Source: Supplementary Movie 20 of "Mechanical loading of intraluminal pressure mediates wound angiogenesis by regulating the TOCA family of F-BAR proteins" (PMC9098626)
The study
The authors cut blood vessels in living zebrafish, film the repair, and ask how blood flow and the mechanical forces it produces affect endothelial cells in the two cut ends.

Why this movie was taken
It follows endothelial front-rear polarity, read from the position of the Golgi relative to the nucleus, in a laser-cut arterial intersegmental vessel of an anaesthetised Tg(fli1a:EYFP-golgi);(fli1a:mCherry) larva, about 3 days old. No mutation or drug treatment under test is mentioned for this experiment. Green is EYFP-Golgi (endothelial Golgi); magenta is mCherry (endothelial cells). Single panel, confocal z-projections, one every 20 min; the printed clock (h:min:s) runs from 0 to about 6 h 20 min. Many file frames are repeats. The matching figure's scale bar is 10 µm; the movie's bar is unlabelled. Blood reaches the upstream stump from the dorsal aorta; the lower stump is probably upstream, but the frames do not label this.

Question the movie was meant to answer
Where does the Golgi lie in the cells of each cut end over time, and how does each end change?

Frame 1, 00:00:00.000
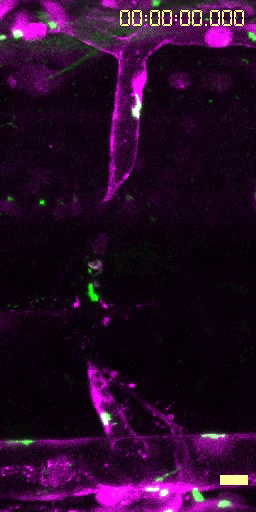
The system is an arterial intersegmental vessel, a tube of thin endothelial cells that normally carries blood from the dorsal aorta up to the dorsal longitudinal vessel. In many vessels under flow, endothelial cells hold the Golgi on the upstream side of the nucleus, whereas in migrating endothelial cells it often sits ahead, toward the leading edge. Cutting the artery separates these cues. The stump on the aorta still receives blood pressure at a dead end, while the other stump has lost its direct arterial supply.

Here the laser has already removed the middle of the vessel, leaving a long gap with EYFP-Golgi and mCherry fragments, probably remains of destroyed cells. The dorsal stump, presumably downstream, keeps an open lumen that tapers to an apparently closed tip. Its clearest cell has its Golgi on the wound side of the nucleus. That position also faces the original blood source, so it may be inherited from flow rather than a response to injury.

The ventral, probably upstream, stump looks damaged: its mCherry is patchy and vesicle-like, and no clear lumen reaches the cut. It has a Golgi near its base, but its nucleus is not distinct enough to assign polarity. Neither stump shows obvious sprouting yet.

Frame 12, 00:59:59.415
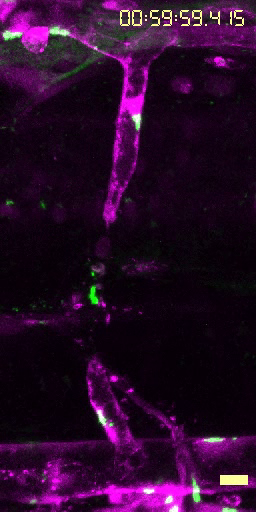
The dorsal, presumably downstream, stump has begun to advance into the wound, while the ventral one mostly re-forms its tube without gaining length. Dorsally, the tip moves toward the gap and changes from a thin taper to a thicker, mCherry-rich end. The wall becomes uneven, with inward bulges by 20 min, and the tube narrows slightly, probably because little pressure now holds it open. The marked cell's body, presumably containing its nucleus, slides toward the wound and by 1 h spans the tube. Its Golgi moves with it and stays on the wound side, so the cell travels Golgi-first. This fits front-rear polarity driving migration, although the orientation was there from the start and passive reshaping could contribute.

The ventral stump changes from patchy to a continuous outline around a dark lumen with a closed tip, clear from 40 min. Aortic pressure may be reinflating it after resealing. Its Golgi stretches along the wall. The densest mCherry there, which lay mostly wound-side of the Golgi at first, lies mostly aorta-side from 40 min; if it marks the nucleus, this cell now faces the wound, but no nuclear marker confirms that.

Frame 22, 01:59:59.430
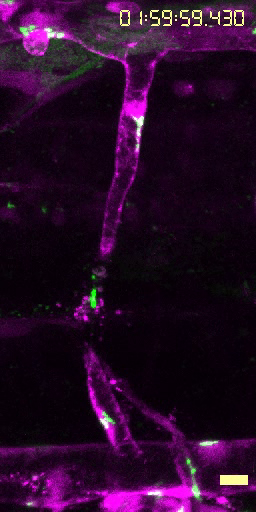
The dorsal, presumably downstream, stump is now doing most of the repair, extending into the wound by elongation rather than by bringing its marked cell's body forward. Its tip advances by roughly a fifth of the initial gap, fastest between 1 h 20 and 1 h 40 min, while that cell body stays nearly in place, briefly pulling to one wall before spanning the tube again. The distal tube becomes longer and thinner but keeps a lumen almost to its mCherry-rich tip.

The Golgi stays on the wound side of the body, but changes from a compact cap into separate pieces and then a string along the wall toward the cut. Front-rear polarity is therefore maintained, and the Golgi may be stretching along the axis of elongation, perhaps supplying membrane forward.

From 1 h 20 min a shifting cluster of mCherry granules gathers around the stray EYFP-Golgi in the wound. It arrives ahead of both tips, so it may be a phagocyte loaded with endothelial remains; in other laser-cut zebrafish vessels, macrophages reach the wound and stay beside the sprouting tips [PMC6028026].

The ventral stump gains far less length; its closed tip becomes narrower and more pointed, mainly by 2 h. Its Golgi remains along the wall beside the lumen, with dense mCherry on both sides by 2 h, so its polarity cannot be assigned.

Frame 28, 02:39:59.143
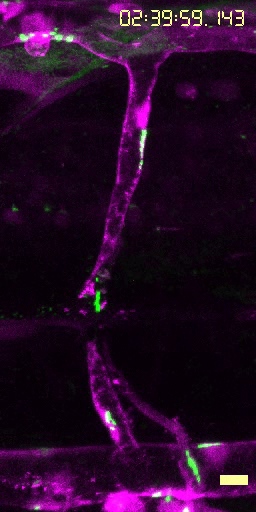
The dorsal, presumably downstream, stump shifts from extending a tube to leading with a sprout-like tip. By 2 h 20 min it sends a thin mCherry process into the debris, and by 2 h 40 min this ends in an irregular, foot-like expansion, with the lumen stopping behind it. This suggests active protrusion, though the mobile mCherry granules touching the tip blur its outline. The intense EYFP-Golgi beside it was in the wound from the start, so it is probably debris rather than the tip cell's Golgi.

Farther back, the marked cell's body creeps slightly toward the wound and flattens against one wall, reopening the lumen beside it. Its Golgi lengthens into a nearly continuous strand on the wound side, so front-rear polarity persists as the cell elongates.

The ventral stump advances about a quarter as far. Beside it, a fine mCherry process continuous with the oblique vessel now runs almost to the stump's tip, so a second vessel is also extending toward the wound. The ventral Golgi gathers just wound-side of an mCherry-dense patch; if that patch is the nucleus, this cell also points toward the wound, so Golgi position alone would not explain the unequal repair.

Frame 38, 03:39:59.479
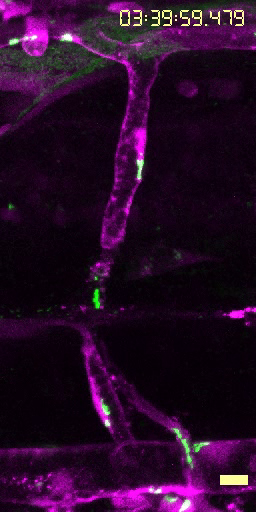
The dorsal, presumably downstream, stump gives up its leading process while the tube behind it shortens and widens. The foot still reaches the debris at 3 h, is blunter by 3 h 20 min, and by 3 h 40 min the lumen ends in a rounded cap well short of its earlier reach. mCherry fragments remain in the wound around a ring-shaped spot that has been there since the cut, probably a laser scar. The process has retracted or pinched off, perhaps for want of stable adhesion. The marked cell's body nevertheless slides toward the wound throughout, about half of it between 3 h and 3 h 20 min. The leading end of its Golgi stops advancing after 3 h, so the strand shortens as the body catches up, but stays on the wound side. Polarity thus persists through tip retreat, so it does not guarantee advance.

The ventral stump gains slightly, extending a thin tip toward the horizontal myoseptum. By 3 h 40 min dense mCherry lies beside and wound-side of its Golgi, rather than mainly aorta-side. If this marks the nucleus, the Golgi may be shifting rearward, making my earlier wound-facing reading there less secure.

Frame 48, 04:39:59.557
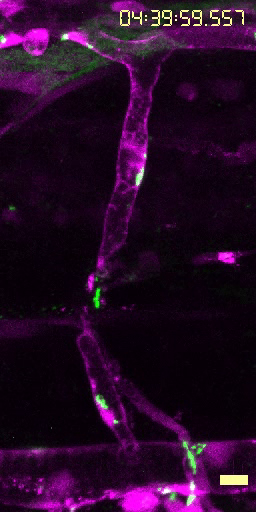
The dorsal, presumably downstream, stump partly recovers from its retreat, now with its lumen close behind the tip. Its rounded cap tapers by 4 h, is blunt at 4 h 20 min, and by 4 h 40 min is drawn along one side into a thin point reaching the fragments left in the wound, probably renewed protrusion. Real contact with those remnants is uncertain. The remnants themselves gather from 4 h into a dense mCherry body beside the stray EYFP-Golgi, perhaps inside a phagocyte. Thin mCherry partitions, seen on and off since the first hour, still cross the lumen and shift position, probably membrane folds or cell borders in a poorly pressurised tube.

The marked cell's body creeps woundward and spreads across the tube by 4 h 40 min. Its Golgi gathers mainly into a compact cap on the wound side, so polarity outlasts both retreat and regrowth.

The ventral stump gains little length, but its lumen widens into a rounded end, consistent with inflation by aortic pressure. Above it a thin mCherry process already crosses toward the debris by 4 h 40 min. After shifting about, most of its Golgi now lies wound-side of the dense mCherry body, with a small piece aorta-side, so the rearward shift I suggested last time was not sustained.

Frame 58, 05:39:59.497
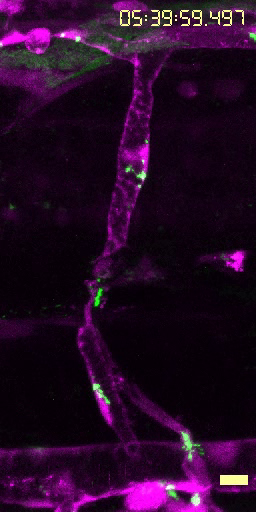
The balance of repair shifts: the ventral, probably upstream, end now closes more of the gap while the dorsal end stalls. A thin mCherry process above the ventral stump's rounded end lengthens by 5 h and reaches the debris beside the stray EYFP-Golgi by 5 h 20 min. Its lumen does not follow, so this looks like a sprout-like protrusion rather than inflation by aortic pressure. The oblique vessel lying against this stump could also be contributing the process. Most of the ventral Golgi lies wound-side of the dense mCherry body, though by 5 h 40 min it also stretches beside it, supporting a wound-facing polarity.

Dorsally, the tapered lumen is blunt again by 5 h and barely advances, although a short point touches the remnants by 5 h 40 min. The marked cell's body stays put while its Golgi breaks into scattered pieces, still mainly wound-side; remodelling or preparation for division are both possible. The ends are nearly bridged through debris, but fusion and a continuous lumen are not evident.

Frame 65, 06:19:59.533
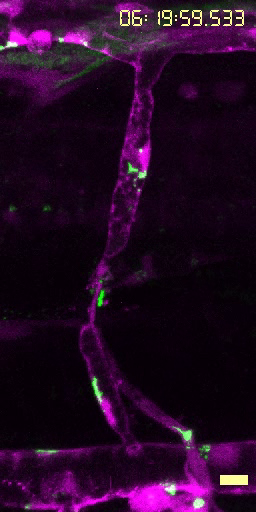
The two cut ends now appear joined by a thin cellular bridge, but not yet by an open tube. The dorsal, presumably downstream, tip becomes dense with mCherry by 6 h, and by 6 h 20 min a nearly continuous strand runs from it past the stray EYFP-Golgi to the ventral stump. This could be contact between protrusions, but overlap in the projection or incorporated debris could also make it look continuous. The stray Golgi lies beside the strand, yet it has kept a block-like shape while shrinking to about two-thirds of its starting area, and no mCherry-filled body surrounds it. The Golgi of the living cells nearby moved and reshaped over the same hours, so debris remains the better reading.

Dorsally, the lumen regains a taper and advances slightly. The marked cell's body thins against one wall without moving forward, while its Golgi gathers into fewer, larger pieces, mainly wound-side. No division is evident, so remodelling now fits better.

The ventral lumen still ends in a rounded cap behind the strand. Its Golgi stretches woundward along the wall from the dense mCherry body, so both ends probably face the wound.

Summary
An arterial intersegmental vessel carries aortic blood dorsally, and cutting it leaves a dorsal, probably downstream, stump and a ventral stump still facing aortic pressure. Both are made of endothelial cells that can crawl, reshape and reseal. From 0 to 2 h the dorsal tube elongated into the wound, keeping a lumen almost to its tip. By 2 h 40 min it led with a thin, foot-like process, about 31 µm beyond its starting point if the bar is 10 µm. That process was lost by 3 h 40 min as the tube behind shortened, leaving a net gain of about 15 µm. The tube partly regrew by 4 h 40 min, then largely stalled. Meanwhile its marked cell's body moved woundward, mostly before 5 h. The ventral stump re-formed a closed, lumenised tube by 40 min and crept forward slowly, about 10 µm by 2 h 40 min, and its lumen widened to a rounded end by 4 h 40 min, probably under aortic pressure. A thin process above it was crossing toward the debris by 4 h 40 min and reached it by 5 h 20 min. By 6 h 20 min a narrow strand appeared to join the ends, without a visible continuous lumen.

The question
The movie answers this partly. The dorsal answer is clear for one cell: its Golgi lay mainly wound-side of the body at 0, 2 h, 3 h 40 min, 4 h 40 min and 6 h 20 min, through extension, retreat and regrowth. This position also faces the original blood source, so it may have been inherited; in uninjured arterial intersegmental vessels about 80% of cells hold the Golgi upstream by 72 h [PMC4895482]. Ventrally, the presumed nucleus is only a dense mCherry patch. It lay mostly wound-side of the Golgi at first, mostly aorta-side at 40 min and 1 h, switched back and forth between 2 h and 4 h 20 min, and lay aorta-side from 4 h 40 min. That Golgi also moved roughly 8 µm woundward after 3 h. The dorsal end advanced about three times as far in the first 2 h 40 min, whereas the ventral end crept, inflated and joined in late. Wound-facing polarity alone therefore does not explain unequal repair. Without a nuclear marker or flow measurement, the movie cannot assign cause.

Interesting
First, mobile mCherry granules gathered around the stray EYFP-Golgi between 1 h 20 min and 2 h 40 min, and a dense mCherry body sat beside it from 4 h to 5 h. They may be a phagocyte carrying endothelial remains; macrophages attend sprouting tips in other laser-cut zebrafish vessels [PMC6028026]. In a companion movie, similar loose Golgi pieces disappear while such a body is nearby. Here the stray Golgi shrank by a third without a visible cell around it, so I favour debris, moderately. A macrophage reporter and a death marker would decide.

Second, the dorsal stump lost its leading process between 2 h 40 min and 3 h 40 min, leaving mCherry fragments around what is probably the laser scar, while the marked cell kept its polarity and slid woundward. Tip adhesion may be controlled separately from polarity. The retreat is clear, its mechanism uncertain; faster imaging of F-actin and junctions could separate retraction from pinching off.

Third, EYFP-Golgi in the oblique vessel beside the ventral stump shifted roughly 20 µm from its base toward that stump, mostly between 40 min and 3 h 20 min. By 2 h 40 min that vessel also had a fine process alongside the stump, which later merged with its apex where the bridging process arises. Its base crosses the aorta toward the vessel below, so it is probably venous or lymphatic; lymphatic cells are known to migrate along these arteries [PMC9042226]. I am confident of the shift, but not of its role; photoconversion or ablation of that vessel, with flow imaging, would test it.

